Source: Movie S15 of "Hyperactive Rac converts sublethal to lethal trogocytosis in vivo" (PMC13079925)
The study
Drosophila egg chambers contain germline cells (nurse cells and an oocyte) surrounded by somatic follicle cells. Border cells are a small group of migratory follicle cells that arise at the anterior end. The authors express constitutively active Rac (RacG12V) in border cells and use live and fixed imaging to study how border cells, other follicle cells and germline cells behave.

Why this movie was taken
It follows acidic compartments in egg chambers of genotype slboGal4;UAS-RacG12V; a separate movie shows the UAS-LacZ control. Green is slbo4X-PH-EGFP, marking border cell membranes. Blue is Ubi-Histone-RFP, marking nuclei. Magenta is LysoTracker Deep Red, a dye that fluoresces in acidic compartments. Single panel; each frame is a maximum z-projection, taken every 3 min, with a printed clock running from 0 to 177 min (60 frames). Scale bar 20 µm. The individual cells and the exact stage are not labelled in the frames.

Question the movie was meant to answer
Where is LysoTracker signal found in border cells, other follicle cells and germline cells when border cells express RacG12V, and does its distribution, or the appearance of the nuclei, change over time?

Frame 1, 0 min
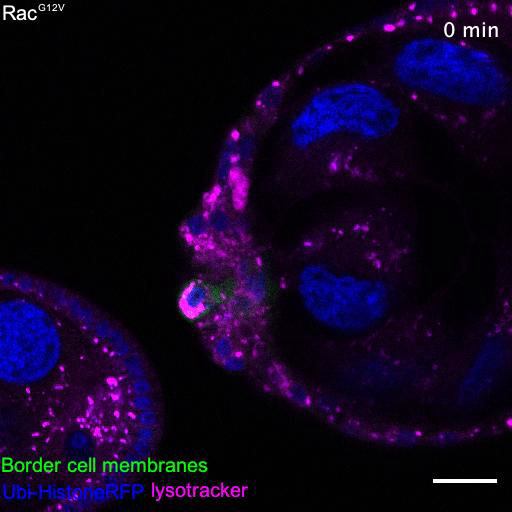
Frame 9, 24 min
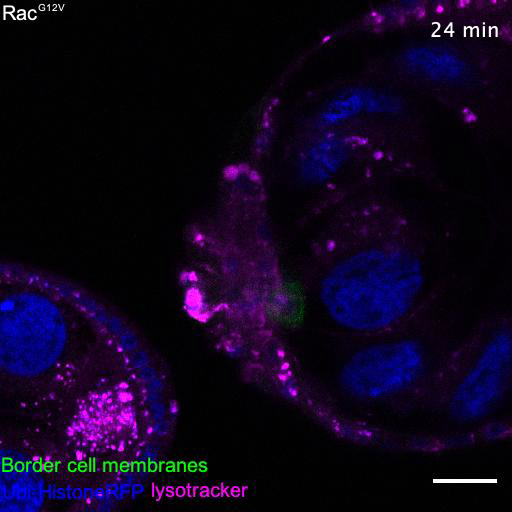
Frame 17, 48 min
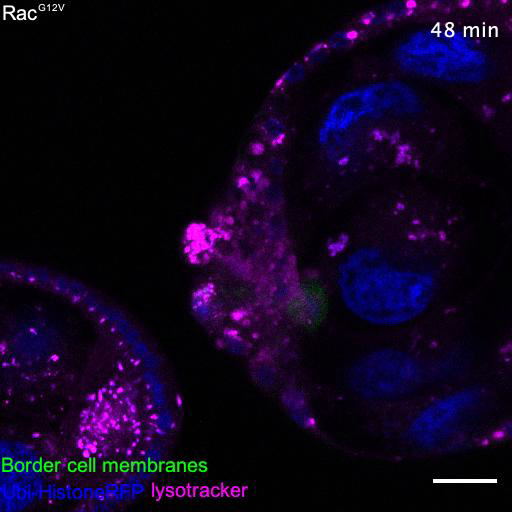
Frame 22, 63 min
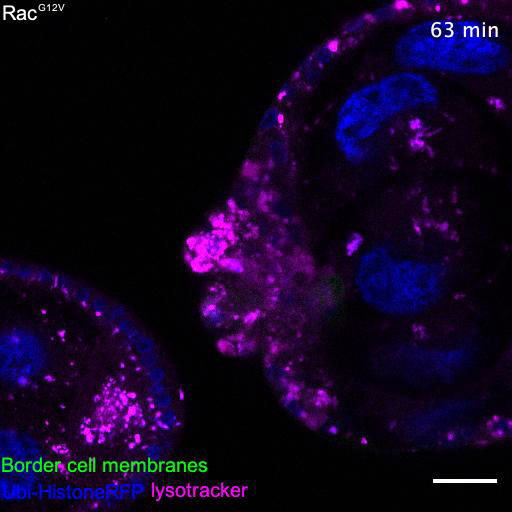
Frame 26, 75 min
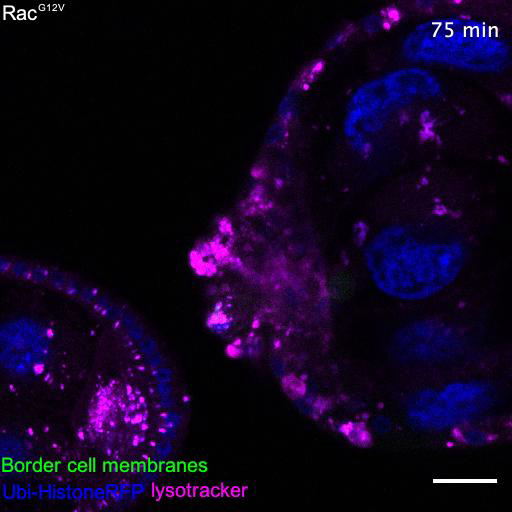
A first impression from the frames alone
The anterior acidic mass roughly doubles in thickness before and during nurse cell collapse. By the measurements in the notes, the mass thickens from about 31 µm at 0 min to 46 µm at 48 min, 51 µm at 111 min and 65 µm at 177 min, so most of the widening comes before any nurse nucleus condenses. Follicle cell enlargement is known to accompany engulfment of dying germline, but there it follows or accompanies death. Here, inference: somatic invasion or swelling could precede and perhaps cause germline death, as a cell-killing engulfment would. Depth drift affects single steps, but the trend survives several drifts.

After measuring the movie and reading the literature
Front cell cap thickens before nuclei collapse
In one fly egg chamber whose border cells carry overactive Rac, the cap of acid-rich surface cells at the front end roughly doubled in depth, mostly before the germ cell nuclei collapsed, while nearby surface cells slid toward it and the germ cells drew back; what drives this was not tested.

What cannot be decided comes first. No available movie gives tissue volumes or blocks caspases with the acidic cap labelled, so whether the cap causes germline death is untested.

What is seen: in the one LysoTracker RacG12V chamber (1 of 1), the acidic cap at the front deepens from about 28 to 61 µm, at two thresholds throughout and at a third until 144 min, through every focus step. Nurse nuclei in the field look normal until about 132 min, so roughly four fifths of the deepening comes before visible condensation.

Where the depth comes from is mixed. Early on, thickness rises 27-29% by 42 min while area rises 0 to 20% depending on threshold: largely reshaping. Puncta of the upper epithelium slide about 37 µm capward while the nurse nucleus beneath moves the opposite way. The lower epithelium slides 20 µm capward by 60 min, but then the estimate reverses to a net -10 µm: the cap edge spreads backward there while more distant cells still arrive. Area eventually doubles. So inflow is seen, and growth or spreading is needed too.

Other chambers agree only in part. In S11 the border cluster lengthens from 30 to 43 µm by 105 min, about when nuclei first condense. There, from 15 to 45 min, the distance from cluster to oocyte shortens 10 µm while the cluster gains only 2, which suggests shrinkage leads, in one chamber. S4 shows no lengthening before condensation, and S6 could not be measured, although follicle nuclei crowd its front by eye. That makes 2 of 3 measurable RacG12V chambers. The LacZ control has no mass. With Q-VD the cluster does not clearly lengthen though the chamber deforms.

I favour follicle cells un-stretching over a shrinking germline, with later swelling, at about 60%. Active invasion that kills is about 12%. Condensation is a late sign, so thickening before it is not thickening before damage.

The paper already states the main elements: nibbling, then shrinkage before condensation, with anteriorward flow of stretch cells, likened to a deflating balloon, and growth of follicle puncta in this very movie. Fig 8 draws shrinkage before caspase activation, and Fig S3H prints frames of this movie with the thicker cap visible. What remains new is a measured time course in one chamber, not a new mechanism. A decision needs 3D volumes of soma and germline from before shrinkage begins.

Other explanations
1. Cells mainly swell or spread with ingested germline: 20% as main cause, likely contributor later. For: area doubles; puncta enlarge; lower cap edge spreads backward after 60 min. Against: area 0 to +20% in the first 42 min while thickness rises 27-29%; inflow seen. Needs cell outlines; not available.
2. Somatic cells actively advance and so cause germline death (first reader): 12%. For: order relative to condensation; border cells at the leading face; bites precede death in the paper. Against: S11 compartment shortening leads cluster lengthening; S12 with Q-VD shows no clear lengthening (1 chamber). Condensation is not the start of damage, so this order does not show cause.
3. Rotation or changing section: 5%. For: focus steps, intensity dips, single projection. Against: smooth slopes, similar change in S11, which itself turns from 0 to 15 min.
4. Diffuse zone is an anterior nurse cell: 3%. For: dim diffuse signal. Against: small nuclei within and border cells on its germline side.
Dye loading alone cannot move both borders; mean red is flat at 13.4-17.3.

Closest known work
Nearest: PMC13079925 (source, opened): shrinkage, anteriorward stretch-cell flow and puncta growth before condensation. Left as new: only the time course of cap depth in one chamber, the measured sliding, and the S11 ordering.
PMC4922577 (opened, keyword passages): follicle cells enlarge and engulf apoptotic germline after starvation, with LysoTracker-positive vesicles. Differs: fixed, after apoptosis, no activated Rac.
PMC7703951 (opened, keyword passages): nurse cell pressure and growth control stretch-cell flattening. Differs: normal growth, no death.
PMC5712531: seen only as a search result. PMC13143007 (commentary): not available.

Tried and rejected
Small-nucleus count in S6 missed plainly visible nuclei; not used. S6 green length is unstable, 9.6-26.9 µm, with no lengthening; it does not count as support. Upper-epithelium flow at y 90-180 px jumps with focus; not used. Threshold 26 fails late. Area in a check includes thin epithelium; a check masks used instead. My earlier reading that lower-side flow simply continued capward was wrong after 60 min. Earlier statement that area barely changed is narrowed: depends on threshold, 0 to +20% by 42 min. S11 length peaks at 47.2 µm at 135 min and falls to 41.3 at 150; the S11 oocyte edge depends on a darkness threshold.

